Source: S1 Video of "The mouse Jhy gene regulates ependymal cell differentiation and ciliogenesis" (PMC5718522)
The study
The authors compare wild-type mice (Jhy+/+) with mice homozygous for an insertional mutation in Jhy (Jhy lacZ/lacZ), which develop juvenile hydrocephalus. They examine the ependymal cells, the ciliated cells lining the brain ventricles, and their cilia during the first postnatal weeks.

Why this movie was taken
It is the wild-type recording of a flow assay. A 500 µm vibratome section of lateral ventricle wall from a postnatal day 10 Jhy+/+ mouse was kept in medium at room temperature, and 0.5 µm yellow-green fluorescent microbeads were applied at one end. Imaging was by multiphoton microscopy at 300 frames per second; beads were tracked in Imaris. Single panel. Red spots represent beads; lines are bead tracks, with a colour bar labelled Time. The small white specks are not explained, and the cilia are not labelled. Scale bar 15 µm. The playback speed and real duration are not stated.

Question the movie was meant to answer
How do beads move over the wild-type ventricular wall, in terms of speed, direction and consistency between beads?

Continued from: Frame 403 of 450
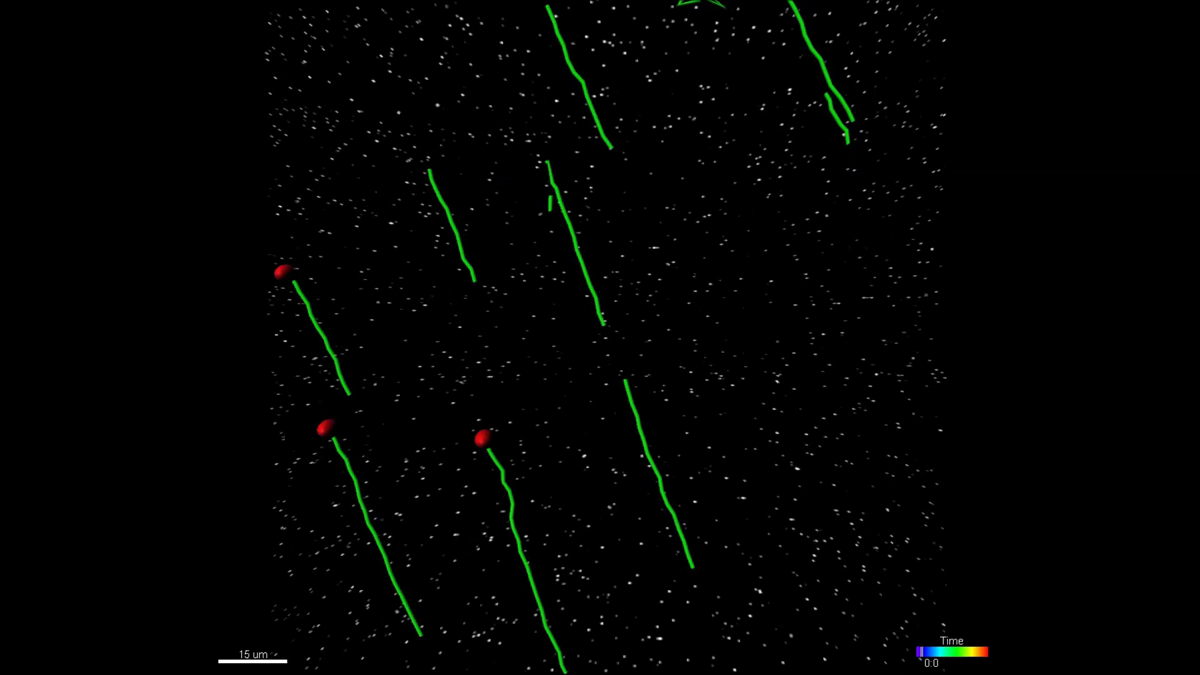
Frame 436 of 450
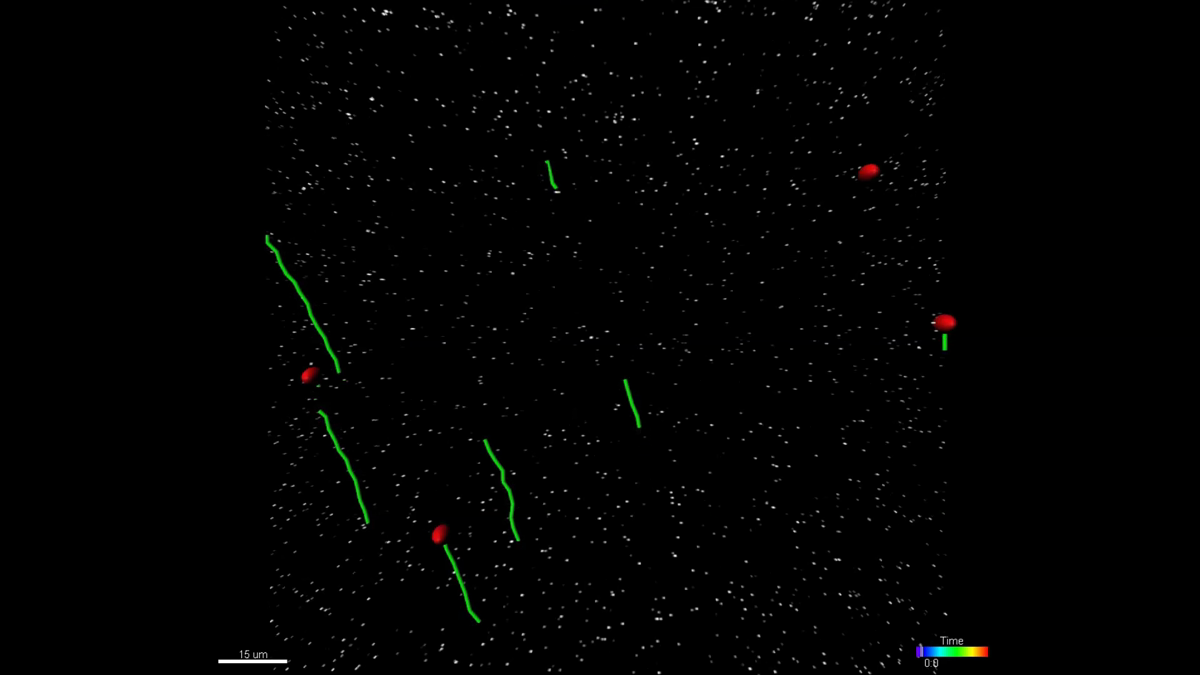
The ependymal current keeps its direction and still carries fast beads, so the recent even speed was temporary. All three earlier beads are gone: one vanished at once, another moved about 4 to 5 µm and vanished, and the third left near the side edge, so speeds across the wall cannot be compared directly.

A new bead, midway between two earlier paths, runs steadily on the common heading and covers about 21 µm in roughly 18 movie frames, near 1.2 µm per frame against 0.8 to 0.9 for its predecessors when last seen. Fresh beads have started fast throughout, so it probably rides in a faster layer above the cilia, though pumping or background flow may have strengthened.

On the opposite side, a bead at the field's edge takes two steps of about 3 µm each along the border, some 20–25° off the common heading. Its marker sits on the image border, so this angle may reflect clipping rather than misaligned tufts. Near the side edge another bead has taken one step of about 2 µm on the common heading, and one more has only just appeared. Background flow remains possible.

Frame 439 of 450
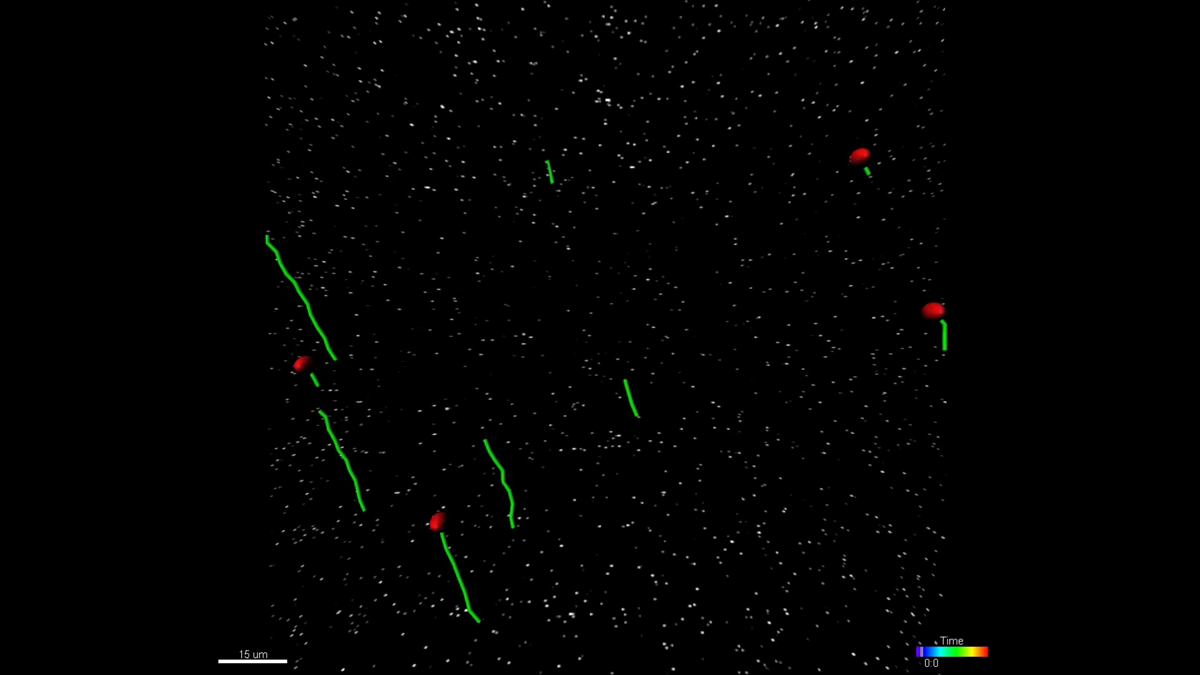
The ependymal current still runs in its established direction, and this single time step strengthens the reading at two patches of wall that had scarcely been sampled. Two recently detected beads, near opposite side edges and more than 100 µm apart, move about 4 µm (a first step) and 3 µm (a second step), with headings within roughly 10° of each other. If the cilia drive this flow, tufts many cells apart share a power-stroke direction.

The bead entering at the field's edge now steps about 3.5 µm obliquely inward. Its three steps together average to within about 10° of the common heading, so its odd first angle was probably marker clipping rather than misaligned tufts.

The recently fast bead moves only about 3 µm, at the low end of earlier steps, while the two on the opposite side make about 4 µm. One step is too little to separate local pumping or bead height from tracking error. Background flow remains possible.

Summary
Ependymal cells carry tufts of motile cilia. From other work, dynein bends the cilia, planar polarity aligns their power strokes, and viscous coupling merges many beats into a current along the wall. Cilia are invisible here, so beads report only the resulting flow.

At frame 1 four beads were marked, without tracks. By frame 25 all had moved 22–30 µm the same way. Through frame 439 beads kept entering, crossing and disappearing, and the current never visibly stopped or reversed. Later beads often retraced earlier paths within 1–3 µm, so flow direction was stable in place and time.

Speed was less constant, with a pattern. Nearly every bead was fastest when first detected and then slowed. The 19 beads lost mid-field fell on average from about 3.5 to 2.6 µm per time step, whereas ten beads leaving at the downstream edge fell only from 3.5 to 3.35. Fresh beads started equally fast upstream and downstream, so the apparent fast upstream lane (about frames 151–313) is mostly newly arrived beads. The likeliest reading is that beads cross the focal layer from faster into slower fluid and then defocus.

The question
The movie answers this partly. Direction and consistency are clear: settled tracks are nearly straight and parallel, usually within about 10° over an interval (frames 25, 118, 256, 346), with path lengths only 1–4% longer than the net distance and no convincing reversals. The kinks, first-step hooks and edge zigzag (from about frame 271) are probably mostly tracking errors. Speed is moderately consistent, averaging 3.1 µm per time step (about 1 µm per movie frame), with spread from about 1.05-fold (frame 382) to 1.6-fold (frame 295).

Absolute speed is not established. Each time point is held for three frames. At 300 time points per second the flow would be about 1 mm/s, surprisingly fast. The companion Jhy lacZ/lacZ recording shows a clock advancing about 33 ms per held step; if this one was sampled alike, beads move near 0.1 mm/s.

In that mutant recording, beads mostly jitter, with net drift of about 0.02–0.25 µm per held step and no common heading, roughly 25 times less than here. This makes a bulk stream inherent to the assay less likely and fits ciliary drive. In a similar assay on adult walls, ethanol treatment abolished bead flow [PMC7021727]. It is still one explant of each genotype, with no arrested-cilia control here.

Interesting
1. Beads slow the longer they stay in view, by about a quarter before mid-field loss, and close beads travel at different speeds (about 13 µm apart at frame 181; nearly touching, then separating, by frame 346). I am confident of the slowing and moderately confident that height above the cilia causes it. Depth-resolved tracking with cilia labelled would test it.

2. Place matters less than time in view. A later bead made about 17 µm where its predecessor made 21–22 (frame 382), and fresh beads ran fast where older ones ran slowly. Locally stronger or varying pumping could add to this, for instance in the exceptionally quick bead at frame 295. Confidence in a truly fast patch is low. Imaging ciliary beat and beads at known height over the same cells would separate these.

3. Headings agree within about 10° between beads over 100 µm apart (frame 439), though on single steps. If cilia drive the flow, polarity spans many cells at P10. I am confident of the shared direction, less so of its cause. Beads over wall with cilia arrested, and basal-foot orientation mapped in the same region, would test this.

